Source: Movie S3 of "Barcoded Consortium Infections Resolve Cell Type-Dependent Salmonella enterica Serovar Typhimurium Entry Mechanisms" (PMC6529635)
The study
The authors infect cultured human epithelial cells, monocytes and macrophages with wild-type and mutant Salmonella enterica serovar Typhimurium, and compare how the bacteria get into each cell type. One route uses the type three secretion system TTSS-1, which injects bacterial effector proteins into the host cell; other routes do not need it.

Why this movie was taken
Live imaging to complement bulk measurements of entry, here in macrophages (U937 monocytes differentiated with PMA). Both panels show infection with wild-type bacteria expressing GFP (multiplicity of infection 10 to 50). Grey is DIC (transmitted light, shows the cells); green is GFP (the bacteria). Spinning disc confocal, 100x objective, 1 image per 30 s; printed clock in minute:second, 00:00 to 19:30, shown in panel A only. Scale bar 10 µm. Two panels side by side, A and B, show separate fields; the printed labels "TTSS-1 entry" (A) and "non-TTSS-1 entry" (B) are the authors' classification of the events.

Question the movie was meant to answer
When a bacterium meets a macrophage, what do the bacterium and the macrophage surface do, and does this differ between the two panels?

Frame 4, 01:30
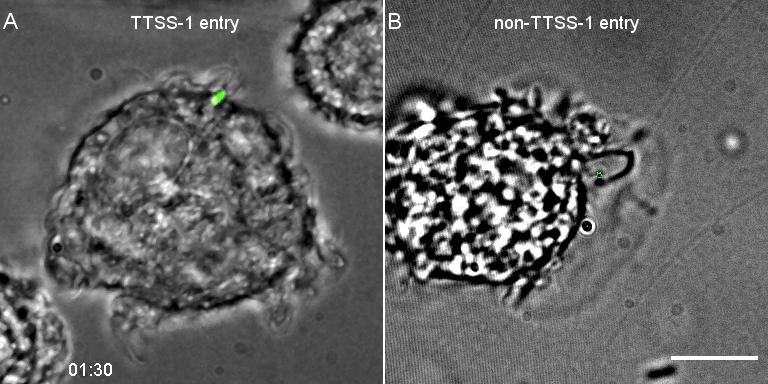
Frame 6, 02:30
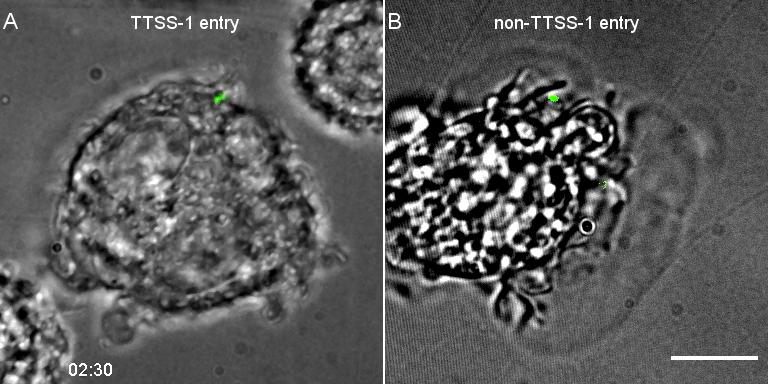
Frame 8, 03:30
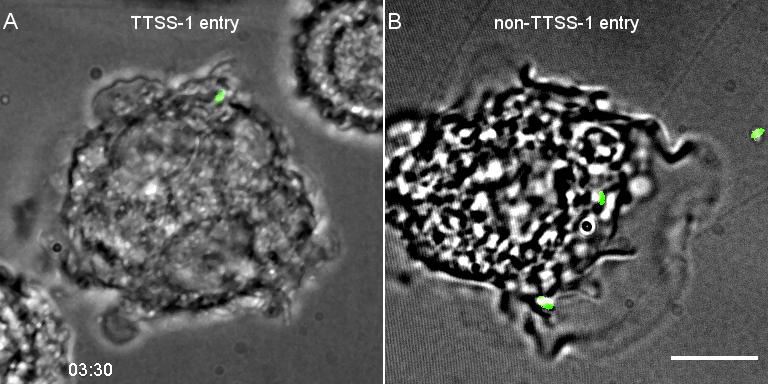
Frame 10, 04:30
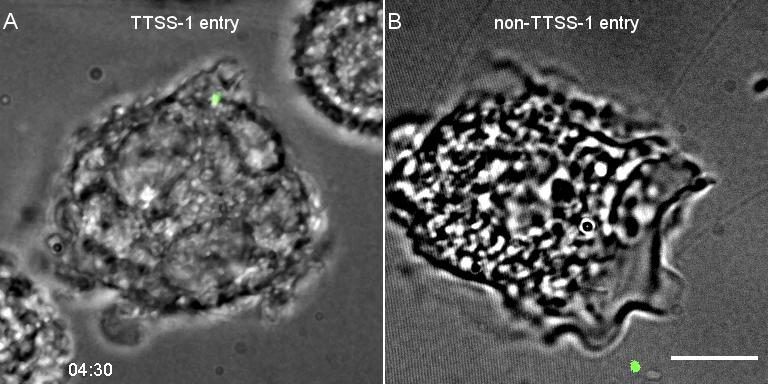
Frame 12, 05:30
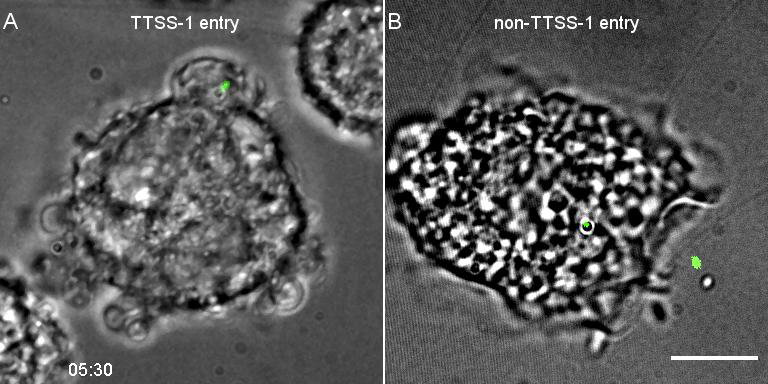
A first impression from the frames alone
The macrophage appears to spread over a nearly stationary bacterium, suggesting capture beneath the cell. Seen: a GFP speck lies outside the cell body at 01:30, at the body-sheet junction at 03:00-03:30 and well inside the outline by 04:00. What changes most is the cell, whose body advances several micrometres past both the signal and a fixed ring of debris. A faint signal near the ring from 07:30 to 12:30 stays within about 1 µm, with no dome. Inference: this bacterium may have been overrun by a spreading macrophage and trapped against the glass or taken up through the ventral surface, without surface protrusions reaching for it. Such an event could be scored as non-TTSS-1 entry in a single focal plane. Continuity between the early and later signal is not certain.

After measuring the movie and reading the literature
Spreading macrophage passes a drifting bacterium beside a fold
In one event, a bacterium first seen within the outline of a membrane fold drifted about three micrometres along the edge of a spreading macrophage as the cell body advanced past it, so it was not stationary, and the film cannot show whether it was above, inside or beneath the cell.

The tests that would decide this event, namely depth, a membrane marker and an outside-only stain, do not exist in the file. What follows rests on one bacterium in one macrophage.

The first reader saw a bacterium that seemed to stay put while the cell grew over it, and proposed trapping beneath the cell without any reaching membrane. The spreading is real: the body grows from about 520-540 µm² to 740-790 µm², its right edge advances about 14 µm between frames 4 and 9 with folds included, and drift is negligible. In the direction of advance the bacterium stays within 0.8 µm, so the cell does pass it. The late speck of frames 16-26 is confined to 0.95 µm.

Two details fail. In frames 4-9 (found in 6 of 6) the bacterium is not stationary: it travels 3.2 µm in 2.5 min along the cell edge. At first appearance it is, in projection, within a hairpin membrane fold, not free on the glass. The reference ring may be dirt in the optics.

My best guess, about 50%, is ordinary capture at a folding, spreading edge, but two checks weaken it. The visible cell texture does not move with the bacterium in any of 5 steps; where it can be matched (3 of 5) it moves outward past it. So I withdraw the idea that the bacterium is demonstrably carried by membrane; this result suits overrun somewhat better. And folds lie near all 5 bacteria seen at this cell's edge, though an enclosing loop surrounds only 1 of 5, so a nearby fold says little. A right-hand bacterium is displaced inward 5-7 µm, with a gap in its track.

Ventral trapping (about 22%) and a bacterium on the upper surface (about 20%) remain open. Early and late specks cannot be joined with confidence: signal is lost in frames 10-11 and 13-15 and extrapolation depends on the frames fitted.

The source paper shows this cell in Fig. 3C, with the central bacterium visible at 03:00, and describes dynamic membrane engulfing bacteria without bacterium-triggered perturbation. Fig. 2 and Fig. S4 hold only bulk data on this point. The nearest outside work showed with depth information that macrophages engulfed rather than spread over surface-bound E. coli; ruffles rolling over particles and ventral uptake of small particles are also known. The other two movies hold no macrophages.

The event is real and already shown by the authors. How the bacterium got there cannot be told from one plane.

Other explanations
1. Overrun: trapped between cell and glass, or ventral uptake (about 22%). For: almost no motion in the direction of advance; visible texture moves outward past the bacterium in the 3 steps that can be matched; no dome; later speck confined to 0.95 µm. Against: 3.2 µm sideways motion, so not fixed to the glass; a fold around it at first detection; no valid substrate mark. Not excluded, since a bacterium can slide under a cell.

2. On the dorsal surface, not internalised (about 20%). For: smooth drift, decoupled from the visible texture, intermittent signal. Against: nothing decisive without z or outside label.

3. Separate bacteria joined into one track (about 8% for frames 4-9; about even odds for early versus late speck). Frames 4-9 have one candidate per frame and small steps; the late speck follows two gaps and a 1.6 µm backward jump.

4. Drift or noise: excluded by ≤0.4 px drift and no signal in frames 1-3. The overlay is thresholded in appearance, so brightness is not used as depth.

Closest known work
Nearest outside paper: PMC3791455 (passages opened). J774 macrophages and surface-bound E. coli: a lamellipodium meets the bacterium, ruffles, pushes beneath it, then a cup forms; one bacterium already touching the lamellipodium was engulfed within 33 s and displaced. Interference reflection and confocal after fixation showed the membrane 'engulfed rather than spread over' it. Same: advancing sheet, membrane at the bacterium, displacement. Differs: E. coli on mannose-coated glass, with depth information. Left as new here: only a track of one Salmonella in one U937 macrophage, without depth.

PMC6529635 (source, passages opened): same event, called engulfment; no tracking.

PMC7948798 (passages opened): 3D imaging of macrophages taking up red cells by ruffles rolling over them (FcγR cups 2-3 min) or slow sinking (10-25 min). Same: fold-based capture. Differs: opsonised red cells.

PMC6940367 (passages opened): uptake of substrate-tethered viruses and nanoparticles at the ventral side. Ventral uptake is a known process; particle and cell differ.

PMC4275903 (passages opened): Salmonella-macrophage adhesion frequency and duration; passages returned do not describe this geometry.

PMC3406100 (abstract in search only): near-surface swimming and cooperative invasion; not this event.

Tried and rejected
- Stage drift: rejected, ≤0.4 px, control shift recovered.
- Ring as substrate mark: not accepted. A ring-contrast trace used poorly placed boxes and was discarded.
- Bacterium carried with local cell texture: tested and not supported, 0 of 5 steps agree; control recovered. My first statement that it was carried along on membrane is withdrawn.
- Fold as a specific capture structure: weakened, because folds lie near 5 of 5 edge bacteria by eye and an enclosing loop near 1 of 5.
- DIC kymograph: inconclusive.
- Joining early and late specks: misses of 0.4, 0.8 or 1.84 µm depending on frames fitted; left open.
- Brightness as depth: not used, because of display thresholding.
- A dark DIC spot near (605,176) in frames 1-3 could be the same bacterium before green detection; not shown.

